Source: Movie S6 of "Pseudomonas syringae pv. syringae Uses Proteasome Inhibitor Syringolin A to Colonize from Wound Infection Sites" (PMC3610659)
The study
The authors work with Pseudomonas syringae pv. syringae B728a, a bacterial leaf pathogen, in leaves of the wild tobacco Nicotiana benthamiana. They compare wild-type bacteria with a ΔsylC mutant, which cannot make syringolin A, a small molecule that inhibits the host proteasome, and ask what this molecule does during infection.

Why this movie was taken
It is one of a set of confocal movies of bacteria in culture, in leaves and in leaf exudate, with wild-type and mutant filmed separately. Here GFP-expressing ΔsylC bacteria were infiltrated into a leaf at 10^5 bacteria/mL and a colony was imaged 24 h later. Green: bacteria (GFP). Red: host chloroplasts. Single panel, 50 frames. The stated length is 200 s, so about 4 s per frame if evenly spaced (interval not stated). The caption gives the frame as 512 × 512 µm; this may be a slip for pixels, as the file is 512 × 512 pixels and bacteria are said to be 1–2 µm long. No clock or scale bar is visible in the frames supplied.

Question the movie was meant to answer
What, if any, movement do the bacteria show at this stage, and what do the bacteria and the host tissue around them look like?

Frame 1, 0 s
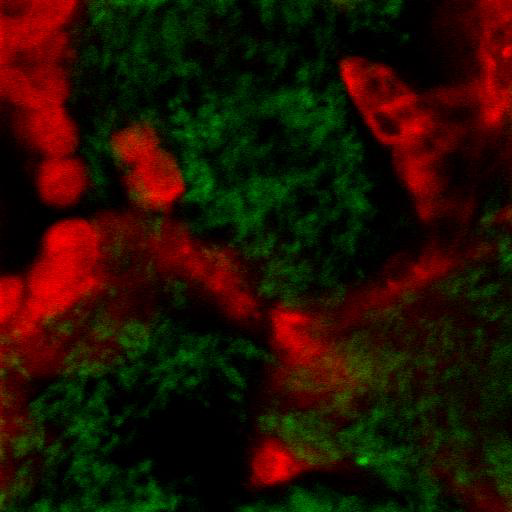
The leaf's intercellular space, the apoplast, is where *P. syringae* normally multiplies: it feeds on what mesophyll cells release, and injects effector proteins that blunt their defences. Its flagella allow swimming only where there is enough liquid and room. Wild-type B728a also secretes syringolin A, which blocks the host proteasome and so, in other work, weakens defence signalling. These ΔsylC bacteria lack that molecule, so the movie asks how a colony moves, and how its host looks, without it.

At 24 h the mutant has clearly multiplied or gathered locally: GFP bacteria fill the spaces between host cells as a dense meshwork with dark gaps, and single rods are hard to resolve. Mixed signal over some host areas suggests bacteria lying above or below those cells. Host chloroplasts, probably seen by chlorophyll autofluorescence, differ by place. Some are discrete, rounded bodies lining a cell edge; elsewhere the signal is smeared into bands or an angular mass with dark holes. That could mean collapsing cells and leaking plastids, or simply cells cut obliquely or out of focus. Taking chloroplasts as about 5 µm, the field is probably near 50 µm wide, not 512. One frame cannot show whether the bacteria swim, jostle or sit still.

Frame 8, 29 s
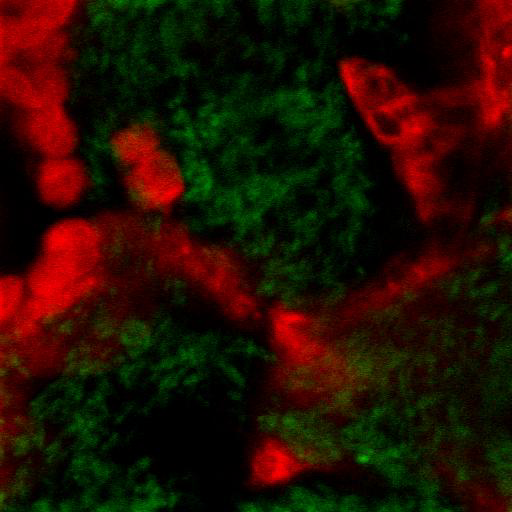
The colony is holding still: over 29 s the GFP meshwork keeps the same strands and dark gaps, and even the single bright spot among the bacteria stays put. Fine texture flickers, but no more than between neighbouring frames. Free swimming at tens of µm/s would scramble this pattern between frames, and Brownian motion alone should carry a loose 1–2 µm rod more than its own length in this time. So most ΔsylC cells are probably held, by crowding, too little free liquid, or a secreted polysaccharide matrix. The movie cannot tell which, and an occasional fast swimmer or slight wriggling in place could be missed. Growth would not show, since doubling takes far longer.

The host is equally static. The smeared chloroplast bands keep their outlines, so they are not motion blur, and no plastid is seen bursting or collapsing. Chloroplasts often stay anchored in healthy mesophyll over seconds, so their stillness does not show whether these cells are alive.

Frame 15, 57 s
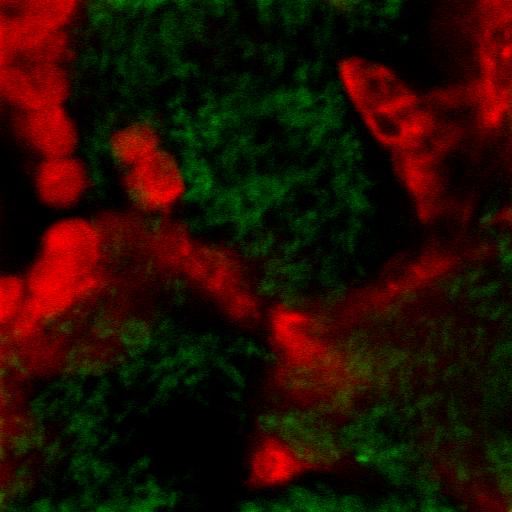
The ΔsylC colony is still locked in place after nearly a minute, which strengthens the case that most bacteria are held rather than just pausing between swims. The GFP strands and gaps match those at 29 s, and even the small ring of GFP signal beside the chloroplast-rich host area keeps its outline. A loose rod should by now have diffused several micrometres, enough to erase this pattern. Any collective creep relative to the chloroplasts is at most about 0.2 µm, a fraction of a cell length, so no liquid current strong enough to carry these bacteria is visible in this part of the apoplast. Cells packed together or embedded in matrix would both behave this way. The ring could be bacteria around a small body or a host structure; its stillness does not decide.

GFP across the colony is about 16% dimmer than at the start while chlorophyll is not, probably bleaching of bacteria that stay under the laser.

The host cells show no new damage: the rounded chloroplasts, smeared bands and holed angular mass persist unchanged. Whatever produced those shapes happened before filming or proceeds too slowly to register here.

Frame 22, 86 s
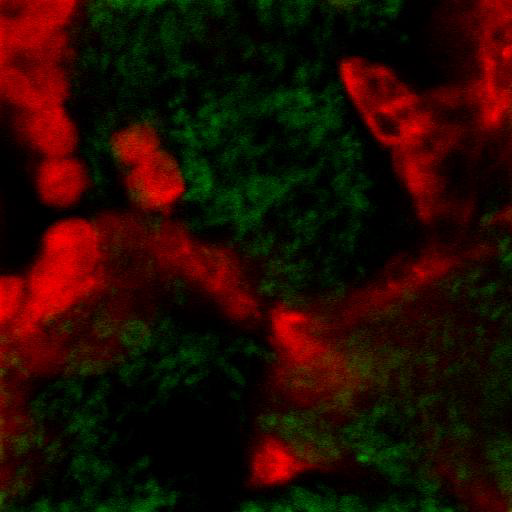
The ΔsylC colony stays in place through 86 s, and its edges now add something to the picture. Bacteria bordering the large dark area in the lower colony, and those beside the paired chloroplasts, have open-looking space next to them, yet none is seen moving into it. If those gaps were continuous liquid, crowding alone should not hold the bacteria at the edge. So either matrix or surface attachment anchors them, or the gaps are air or the interior of host cells, closed to bacteria; this optical section cannot tell which. The fine GFP texture varies evenly everywhere, no more at the colony's edges than in its middle, as image noise would. It is therefore no sign of wriggling bacteria, though movement below the resolution limit could still go unseen. The colony's GFP is now nearly 30% dimmer than at the start, still without any strand moving.

The host chloroplasts keep their positions and outlines. The small one near the lower colony keeps the same internal pattern, a dimmer side and a brighter side, and so gives no evidence of plastid breakdown.

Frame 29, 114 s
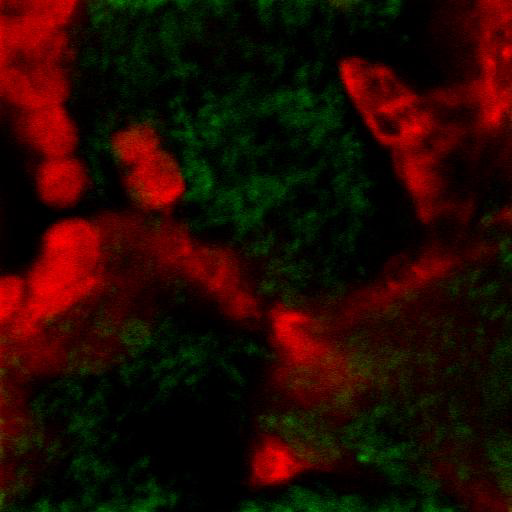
The ΔsylC colony remains held in place at nearly two minutes, and rotation now seems restricted as well as travel. Along the upper margin of the lower colony, oblique GFP streaks keep the same tilt to within a degree or so from 86 to 114 s. The longest is nearly 4 µm at the estimated scale, more than one rod of 1–2 µm, so it is probably bacteria lined up end to end or side by side rather than a single cell. A free rod in water would lose its orientation within seconds and break such a line, so these bacteria are probably gripped by neighbours, matrix or a surface. Single rods within a streak are not resolved, so small rocking could still go unseen.

Immobility does not mean death: retained GFP fits bacteria with intact envelopes, but does not prove they are active. Nor can it be blamed on the missing syringolin A without the wild-type movie.

The host chloroplasts, including the pair pressed against the colony, keep their positions and outlines, so contact with the bacteria brings no visible plastid change on this timescale.

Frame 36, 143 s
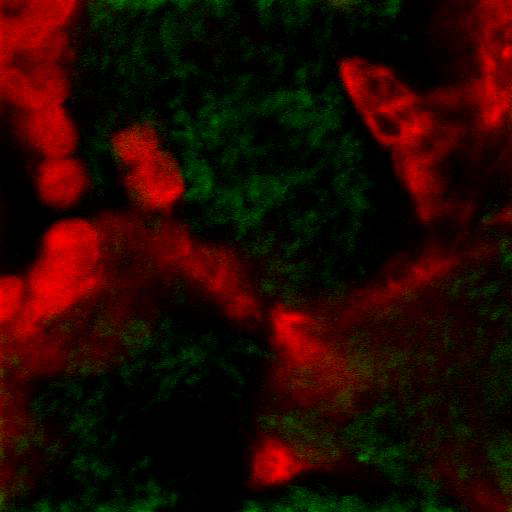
The ΔsylC colony shows no travel between 114 and 143 s: its GFP strands, the bright spot and the ring beside the chloroplast-rich area all keep their places. The hold on these bacteria therefore looks lasting, rather than a brief pause. The oblique streaks in the lower colony are fainter, but keep their tilt and stand out from their surroundings as much as before, so the case for restricted rotation holds. The fading belongs to a steady trend: GFP over the colony has fallen to a little over half its starting level, without strands dispersing, while chlorophyll has stayed level. Photobleaching is the likeliest cause, since focus drift should change the chlorophyll image too; dimming on its own is no sign of bacteria dying or leaving.

The host chloroplasts neither shift nor change outline, even the pair touching the colony. No plastid is being carried by cytoplasmic streaming here; that fits plastids anchored in living cells as well as cells that have already died.

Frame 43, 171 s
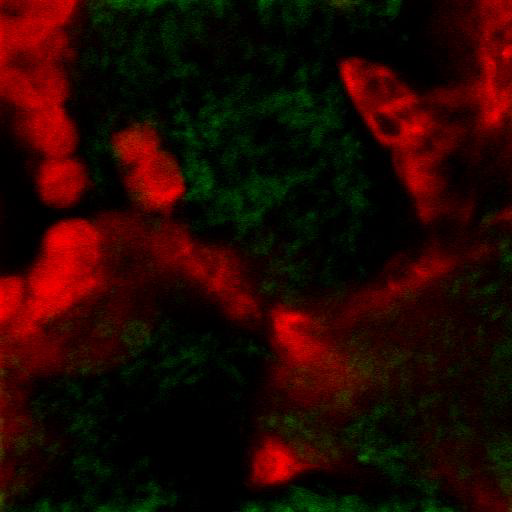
The ΔsylC colony is still held in place at nearly three minutes: the GFP strands, gaps and bright spot match those at 143 s, and no bacterium is seen leaving the edge beside the paired chloroplasts. The oblique streaks in the lower colony continue to dim along with the rest of the colony, now at a little under half the starting GFP, but their tilt has not changed. Bacteria in these streaks have therefore been kept from turning as well as from travelling.

Besides being physically held, these bacteria may have stopped making or driving flagella. Plants recognise flagellin, and some *P. syringae* strains lower flagellar expression inside leaves. Switched-off motors alone would still leave loose rods diffusing, however, so some physical restraint is needed as well.

The host chloroplasts keep their positions and outlines, showing neither streaming nor fresh damage.

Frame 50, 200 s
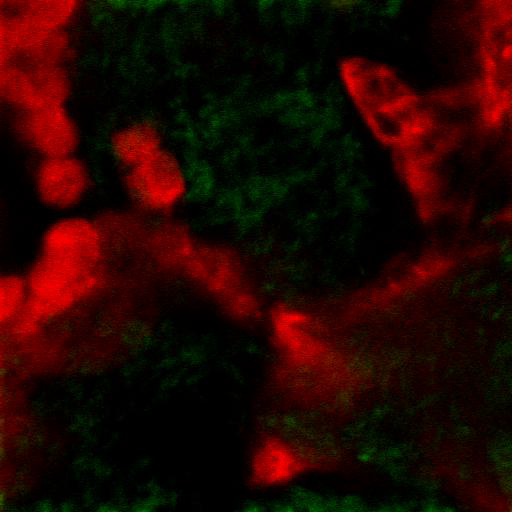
The ΔsylC colony ends the movie as it began, with no visible travel: from 171 to 200 s its GFP strands, its bright spot and the bacteria against the paired chloroplasts keep their places. The ring and the oblique streaks dim with the rest of the colony, whose GFP ends at about 40% of its starting level, but they keep their shape and tilt, so bleaching is likelier than bacteria leaving.

Over 200 s, then, most resolvable bacteria behave as a settled colony rather than a swimming population. Packing, matrix, attachment or scarce liquid could each hold them, perhaps with flagella switched off as well. Exudate is a useful test: if bacteria swim once in free liquid, the restraint lies in the colony setting rather than in lost ability. Only the wild-type movie can show whether syringolin A matters here.

The host chloroplasts finish unchanged, so the smeared and holed areas either predate filming or reflect how the cells were sectioned. Whether those cells are alive would need a viability stain.

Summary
*P. syringae* grows in the leaf's intercellular spaces, where it can swim only if liquid and room allow. At 0 s, 24 h after infiltration, the ΔsylC bacteria already form a dense GFP meshwork between and over host mesophyll cells. From 0 to 200 s its main strands, gaps and bright spot stay in place, so most resolvable bacteria are held. Loose rods would have diffused several micrometres; parts of the lower colony creep by only about 0.2 µm relative to the chloroplasts, mostly in the first minute. Crowding, matrix, attachment or scarce liquid could each hold them, perhaps with flagella switched off too.

GFP dims steadily to about 40% of its starting level by 200 s, while chlorophyll fluorescence hardly changes. Photobleaching is the likeliest cause; the ring and streaks fade with it but keep their shapes. Host chloroplasts keep their positions and outlines. Their rounded, smeared and holed forms were present at 0 s, so the movie shows no damage developing.

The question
The movie answers the movement question fairly clearly for the colony as a whole: the ΔsylC bacteria show no visible swimming or spreading, and no drift beyond that small creep. GFP varies from frame to frame like image noise, at edges and middle alike, whereas swimmers in the wild-type movie stand out far above it. For individual cells the answer is partial, because single rods are barely resolved and rare swimmers or slight rocking could be missed.

Immobility within a colony is not special to the mutant. In the matching wild-type movie the packed bacteria are equally static, and only those in the open space along the colony's edge move. Mutant bacteria also move in leaves at 6 h and along the edge of the mass in exudate, so they have not lost the ability. This field may simply include no liquid-filled edge; one colony per strain cannot show whether syringolin A changes that.

Appearance is also answered in part. The bacteria form a dense, gapped meshwork, and the chloroplasts range from rounded to smeared or holed. Whether those host cells are damaged, alive or merely cut obliquely is not shown. Hollow-looking plastid signal also occurs in the wild-type field, so such shapes alone do not mark a mutant-specific effect.

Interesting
1. The GFP falls while chlorophyll holds steady, and no bright newcomers appear. In the wild-type movie the static colony fades too, while bacteria passing through the edge stay nearly as bright, as expected if fresh cells keep arriving from outside the imaged plane. The mutant colony's fading therefore fits little exchange. Dimming: confident; meaning: moderate, since light also bleaches bacteria above and below the plane. Test: bleach a small patch and watch for recovery, with a low-exposure control.

2. The paired chloroplasts lie amid bacteria, apart from the other plastids. They may belong to a host cell lobe reaching into the colony, or may have been released from a broken cell. Position: confident; cause: unknown. Test: z-stacks with plasma-membrane and wall markers, plus a viability stain.

3. A GFP ring about 3 µm across, smaller than the roughly 5 µm chloroplasts and with signal across its middle, keeps its outline to 200 s as it dims. Bacteria may surround a small host body or gap, or the ring may be chance packing. Low confidence, from one example. Test: higher-resolution z-stacks with a wall stain, counting rings across wild-type and ΔsylC colonies.

